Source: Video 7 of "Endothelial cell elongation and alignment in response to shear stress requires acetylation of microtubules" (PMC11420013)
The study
The authors culture human endothelial cells (aortic or umbilical vein), keep them static or expose them to laminar shear stress, and use drugs or CRISPR to alter microtubule dynamics or acetylation, then examine cell shape and orientation.

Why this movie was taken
It appears to belong to a set of live recordings used to check microtubule activity under each treatment. Cells were transfected with EB3-GFP (green), used as a marker of microtubule growth and polarity. The file has no caption and no treatment label, so the condition is unsure: it could be DMSO control, a microtubule drug (taxol, nocodazole, colchicine), or an acetylation perturbation (tubacin, 5z-7-oxozeaenol, HDAC6 or aTAT1 inactivation), static or after 48 h of flow. Single panel, spinning disk confocal, denoised. The methods give one image every 2 s for 2 min, which fits the 61 frames; no clock is printed. Scale bar 20 µm.

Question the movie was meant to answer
How does EB3-GFP signal behave over time in this cell: does it move, where, and in what pattern?

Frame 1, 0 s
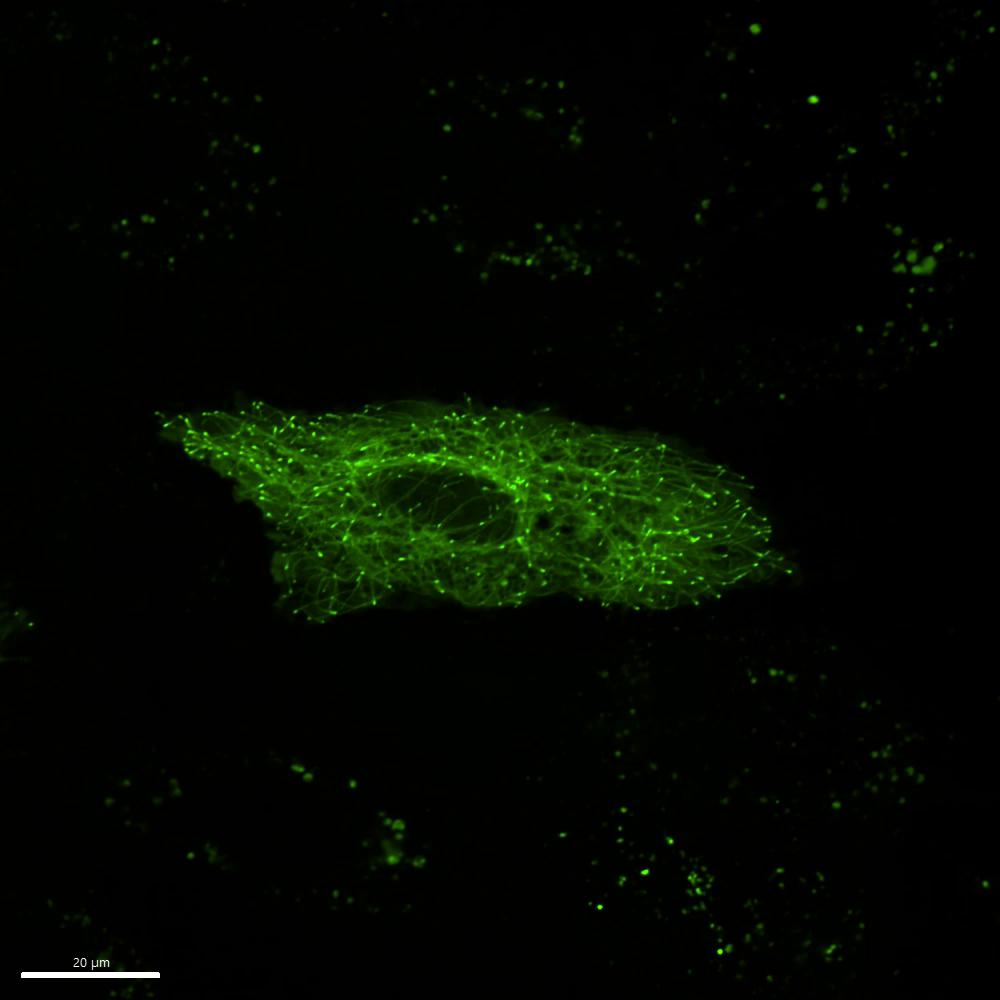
A single transfected endothelial cell carries an extensive microtubule array, and EB3-GFP shows both its tips and its shafts. Microtubules grow mainly by adding GTP-tubulin at their plus ends. EB3 binds the young, stabilising cap there and falls off as the lattice matures, so a growing end normally carries a short comet that travels with it. The movie will test whether these ends advance and where they go. The authors' labelled montage contains this same recording as a nocodazole-treated aortic endothelial cell after laminar flow, so slowed ends are the expectation to test.

At this moment the cell holds abundant polymer, with hundreds of bright spots, many capping the ends of visible filaments. Near the cell margins many of these filaments end in outward-facing spots, suggesting plus ends directed toward the periphery. Filaments also cross the dim nuclear region, probably above or below the nucleus, and a dense focus at one nuclear edge could be the centrosome. EB3 along the shafts probably reflects high expression, though altered lattice structure is possible.

Such an intact array means the drug has not depolymerised the microtubules, as a high dose would. The cell is elongated, roughly 90 by 30 µm, which fits prior flow but alone would not prove it. Scattered puncta in the surroundings lack filaments and are probably autofluorescent vesicles in untransfected neighbours. One frame cannot yet show growth.

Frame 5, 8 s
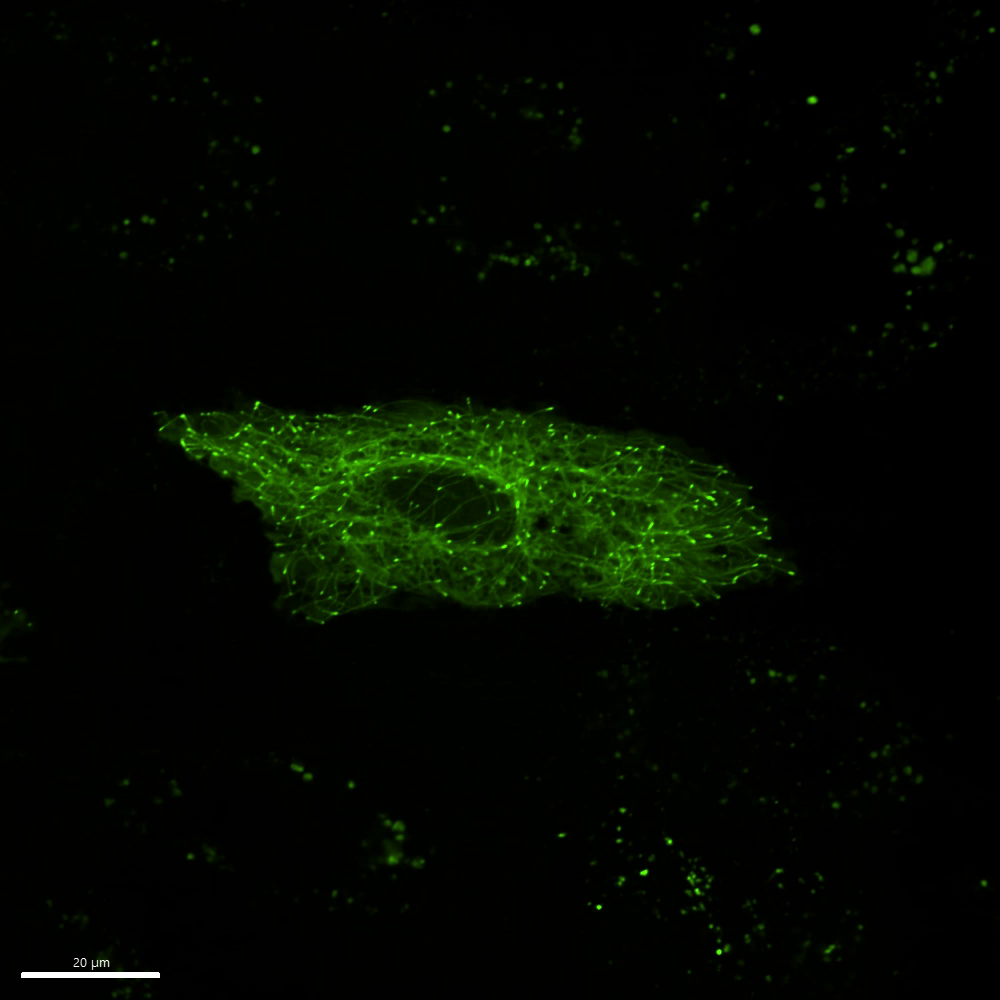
The microtubule ends keep their EB3-GFP and creep rather than run. Followed from frame to frame, they typically move at about 0.04 µm/s near the margin and 0.05 µm/s deeper in the cell, slow but clearly above the 0.01 µm/s apparent motion of vesicles in neighbouring cells. One of the two outermost ends at the pointed tip advances about 0.8 µm outward at the front of a straight shaft, as tubulin addition would do. Most isolated ends at the blunt tip and along the edges shift far less, and no common outward stream emerges. In other human umbilical vein endothelial cells microtubules grow at about 0.19 µm/s [PMC3672205], and a flow control from this study, tracked the same way, runs at about 0.34 µm/s, so an untreated end would cover 1.5-3 µm in this time.

The compact spots fit slow growth. EB3-binding sites last only about 2 s in other cells [PMC8606533], so a slow end leaves a short cap behind it. Nocodazole, which ties up free tubulin and can join growing ends, probably causes the slowing; pausing at the cell edge and high EB3 expression may add to it.

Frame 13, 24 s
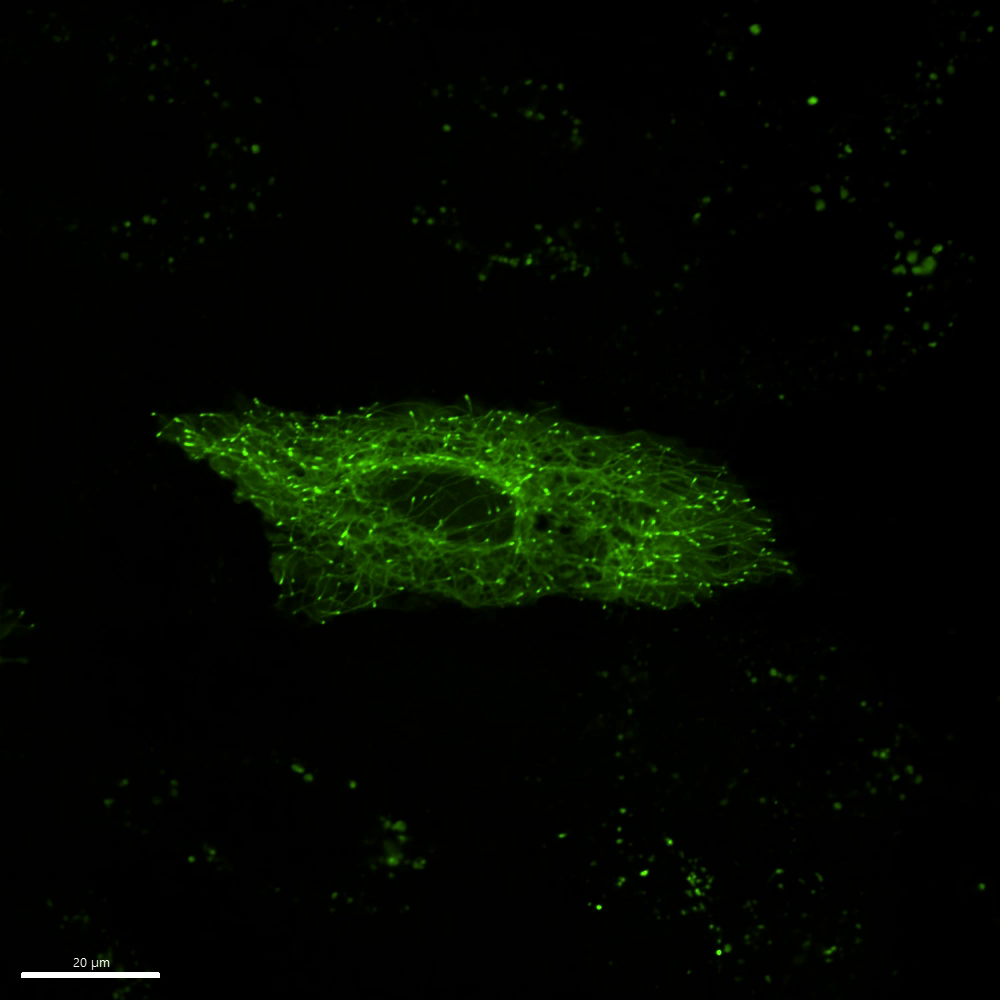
Microtubules are growing slowly, and the longer interval now makes it visible. Over the nucleus, two microtubules facing opposite ways advance toward each other: each EB3-capped end gains roughly 1.6 µm, about 0.1 µm/s, and the gap between them closes from about 4 µm to 1 µm. Each cap stays at the front of its own shaft, which favours tubulin addition over sideways bending, and the opposite headings mean that plus ends here do not all point the same way.

The margin is not static either. The end at the pointed tip moves another 0.9 µm outward, and at the blunt tip a second end starts to advance toward the edge by about 1 µm. Other isolated ends along the long edges stay within about half a micrometre. At the 0.2-0.3 µm/s typical of other mammalian cells, free growth would have added 3-5 µm.

In other work EB proteins leave within seconds once growth stops, so persistent spots probably mean that tubulin is still being added or exchanged slowly at these tips. Damping by nocodazole probably sets the low rate throughout the cell, while contact with the cell edge may hold the stiller peripheral ends further back.

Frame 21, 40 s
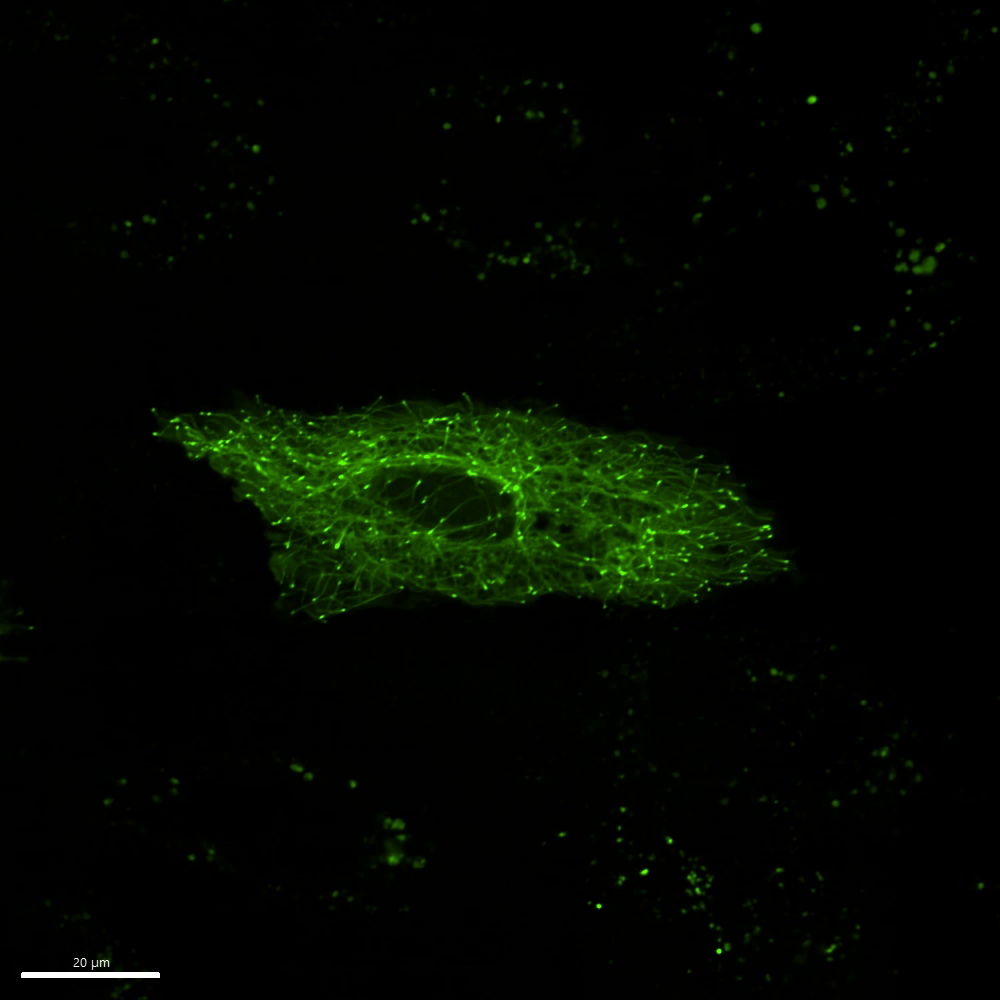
Interior microtubules lengthen while ends that reach the margin slow down. Over the nucleus, one EB3-capped end moves about 2.5 µm in 16 s, roughly 0.16 µm/s, drawing a lengthening shaft behind it and swinging alongside a neighbouring filament. Next to it, the two caps that had been approaching each other meet and briefly appear as one spot. Near the long edge above the nucleus, another end climbs about 1.9 µm toward the margin at 0.12 µm/s and slows as it arrives. The outermost end at the pointed tip also slows, adding only about half a micrometre.

Some ends lose ground. In the broad lobe beside the nucleus, on the side toward the pointed tip, several capped ends seen at 24 s are gone or dim by 40 s. At the blunt tip, one end whose cap has faded steps back about 0.7 µm, as a short loss of tubulin would do.

The lobe's losses probably reflect caps disappearing as ends pause or shorten, although filaments leaving the focal plane could look similar. Nocodazole has therefore slowed dynamic instability without stopping it, and the margin probably adds a physical or cortical barrier that stalls arriving ends.

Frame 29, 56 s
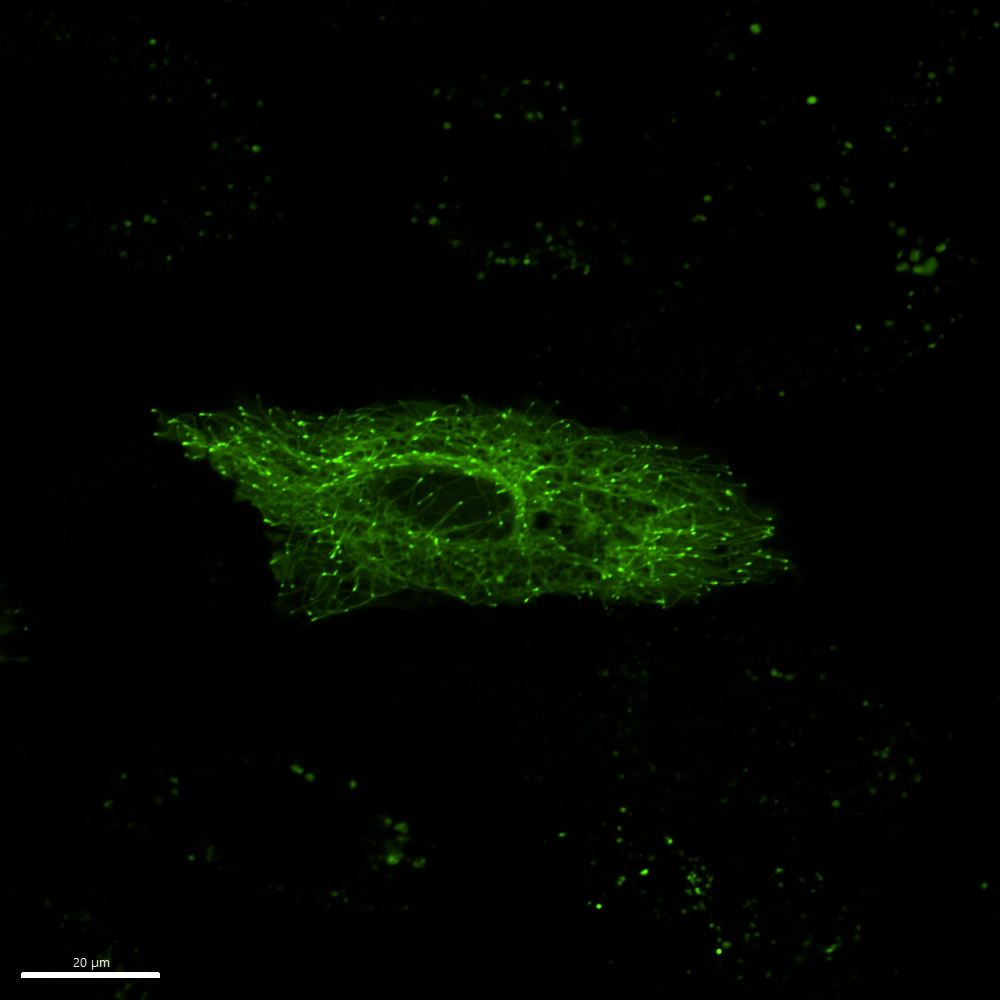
A microtubule over the nucleus makes the largest move so far. Its EB3-capped end creeps at first, then springs about 1.6 µm forward between two successive images at 46-48 s, and goes on to advance another 1.2 µm by 56 s. The spring, near 0.8 µm/s, is far too fast for tubulin addition in this cell, so a bend was probably released or a motor slid the filament; the later advance, about 0.15 µm/s, could be growth. At the corner of the broad lobe, a microtubule lying along the margin extends about 1.1 µm in line with its shaft, roughly 0.07 µm/s, in small steps that fit slow tubulin addition.

At the pointed tip the outermost end has run out of room. It stays in place while its shaft, straight before, bows into a curve. More polymer is being fitted between a fixed tip and the cell body, either by growth against the edge or by motors pushing from behind. Near the long edge above the nucleus, the end that had climbed to the margin stops there and its cap fades.

The array stays dense, with no visible wave of shortening. Slow growth that stalls or buckles at the edge fits nocodazole-damped tips meeting a barrier.

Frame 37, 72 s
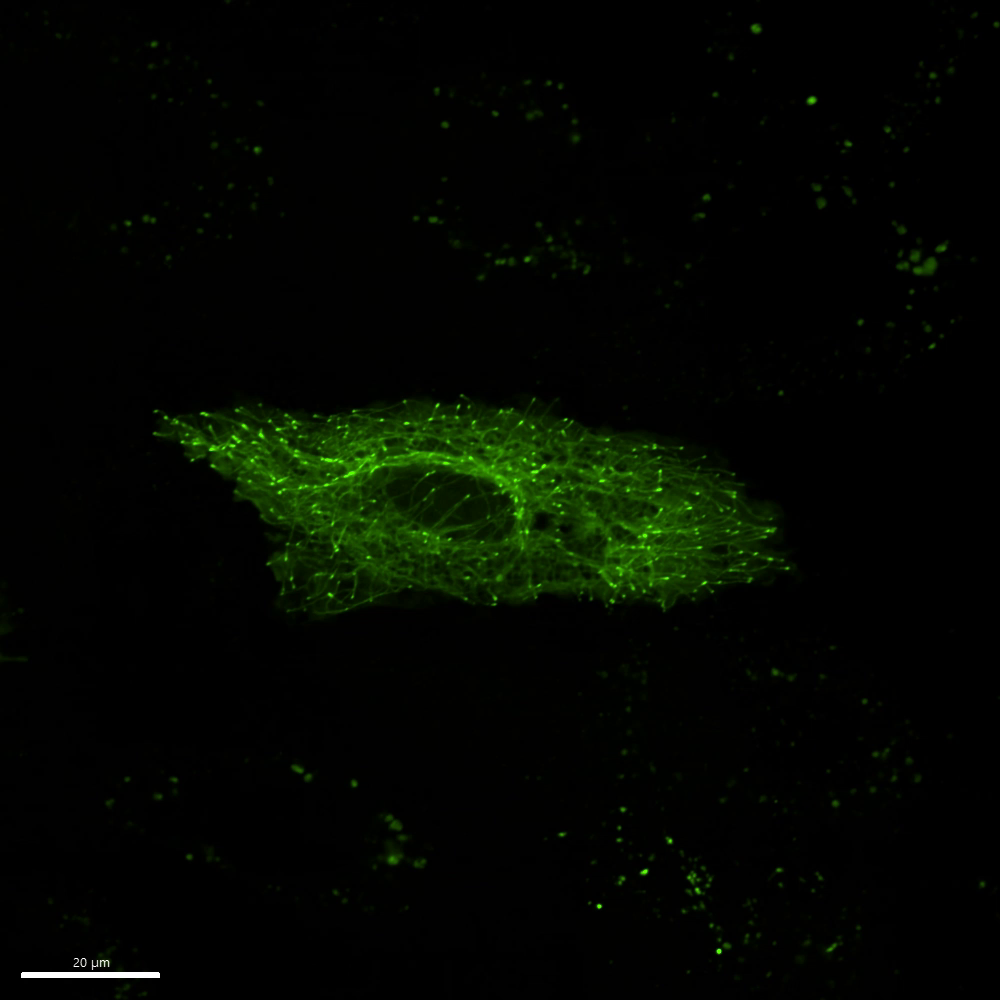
The microtubule that had been growing along the margin at the lobe's corner now shortens. Its end edges forward until 60 s while its EB3-GFP cap dims; the cap is then lost and the bare shaft draws back about 2 µm in the next 6 s, near 0.3 µm/s, until it can no longer be followed. That order, cap loss and then rapid retreat, is a catastrophe: once the GTP-like cap has matured or fallen away, the lattice behind it comes apart. Shortening in untreated endothelial cells runs at about 0.24 µm/s [PMC3672205], so this end shrinks at a normal pace although it had grown slowly. Its earlier advance was a bout, not continuous growth.

Over the nucleus, at least two capped ends move forward in line with their shafts by roughly 1.3-1.5 µm, about 0.1 µm/s, in a similar direction, although sliding could still contribute.

The outermost ends at both cell tips remain capped and nearly fixed, and the shaft behind one pointed-tip end stays strongly bowed. Nocodazole in this cell therefore seems to limit tubulin addition more than tubulin loss, though one shortening event cannot give a general rate.

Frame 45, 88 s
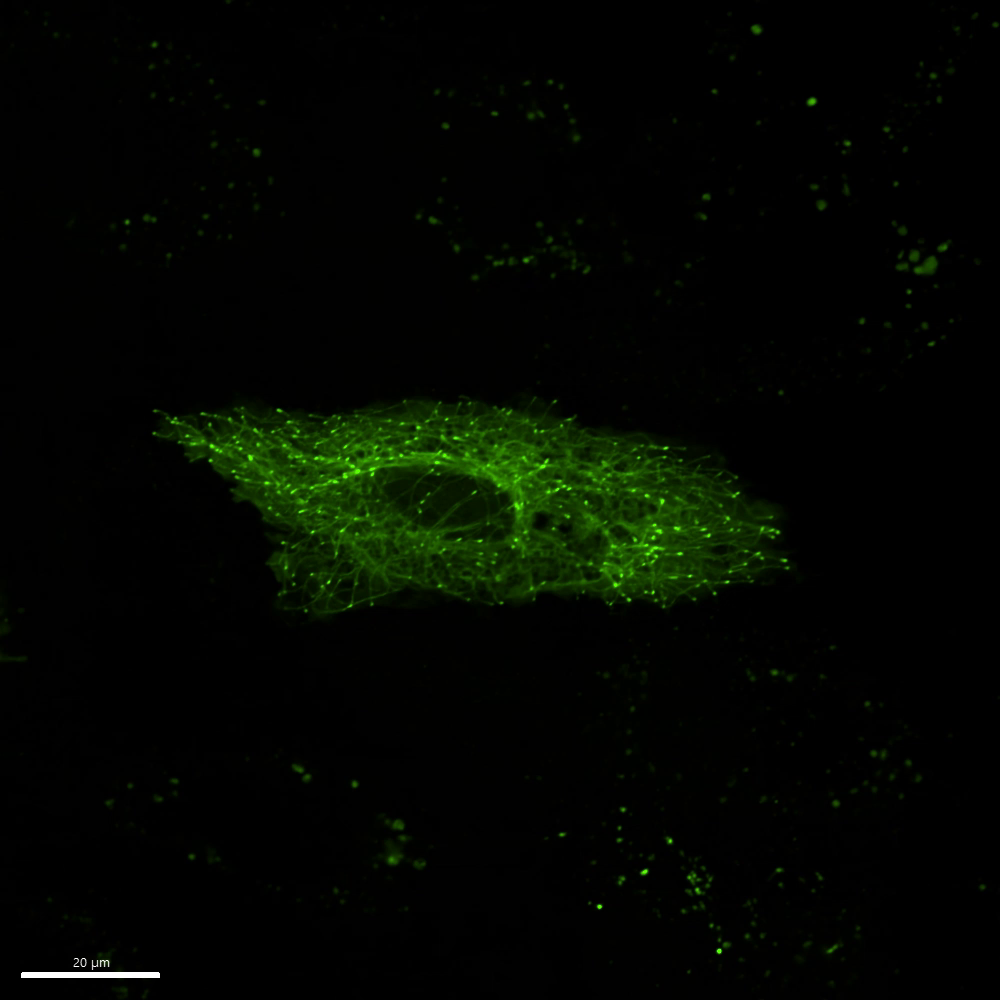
Microtubule ends continue to behave unevenly: EB3-capped ends at both cell tips hold almost still, while a few others creep forward. Along the long margin nearest the broad lobe, an isolated capped end appears to shift about 1 µm toward the blunt tip in 16 s. Over the nucleus, a capped end advances by a similar distance roughly in line with its shaft. Both rates, near 0.07 µm/s, fit slow tubulin addition, although sliding or bending could contribute.

Caps also change in the broad lobe and along the opposite margin, where some ends dim, but crowding prevents me from telling shortening from focal drift. The array stays dense, so any losses remain local rather than becoming net depolymerisation. This supports slow, patchy tip activity, which nocodazole-damped tubulin addition would produce, with local restraint at the cell edge probably holding the outermost ends.

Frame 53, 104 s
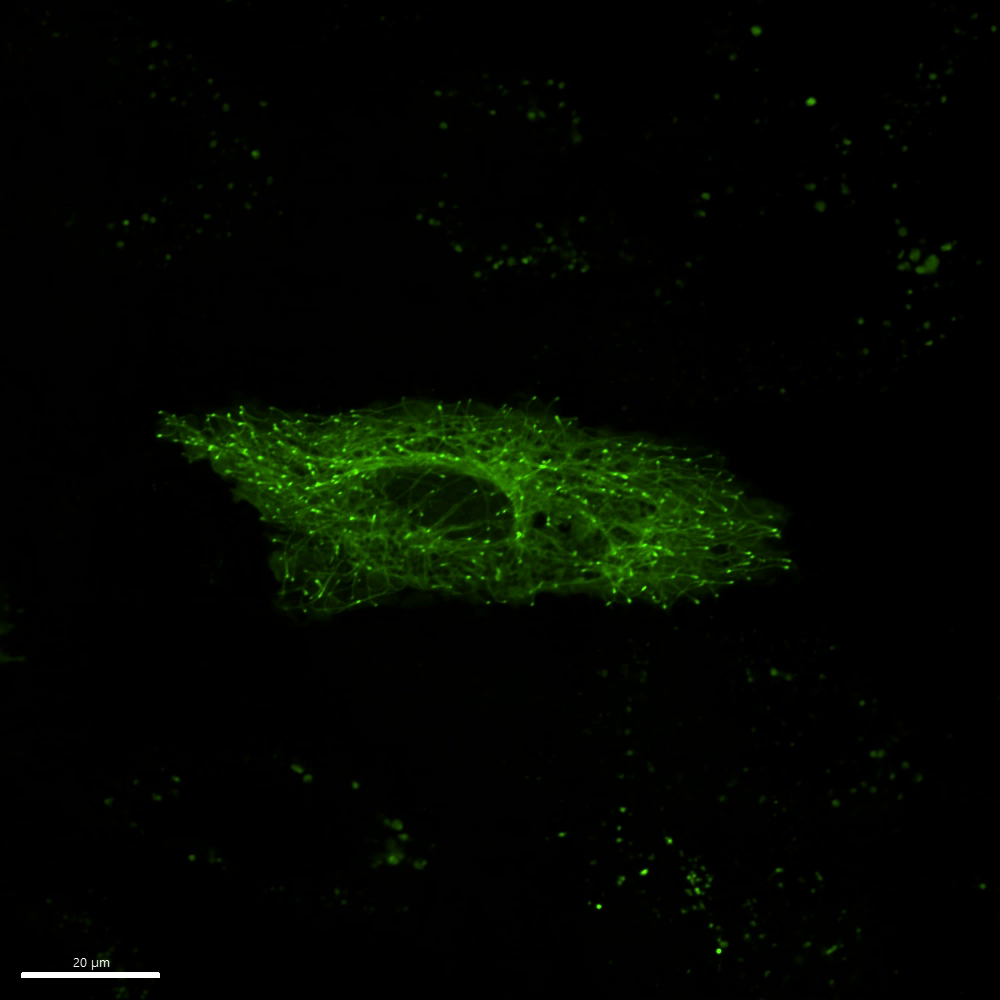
The two outermost microtubules at the pointed tip falter and recover. Between 88 and 96 s their EB3-GFP caps dim, one almost disappearing, and by 104 s both ends have stepped back about 0.7 µm and brightened again. The dim cell edge between them does not move in, and vesicles in neighbouring cells barely shift, so neither retraction of the tip nor field drift explains it. Partial cap loss, a short retreat and a renewed cap fit brief shortening followed by rescue, though whole filaments pulled back together would also keep the ends in step, and a focus change could account for some of the dimming.

Over the nucleus, neighbouring microtubules extend in opposite directions along the same line: one end gains about 2.2 µm, 0.14 µm/s, while the other creeps roughly half a micrometre the other way. Plus ends therefore point both ways here. In the broad lobe, two capped ends also advance about 2 µm, and another moves just over a micrometre along its lower edge. At the blunt tip, the outermost ends remain within about half a micrometre.

The array remains dense. Growth persists inside the cell, slow and local, while ends at the edge mostly wait.

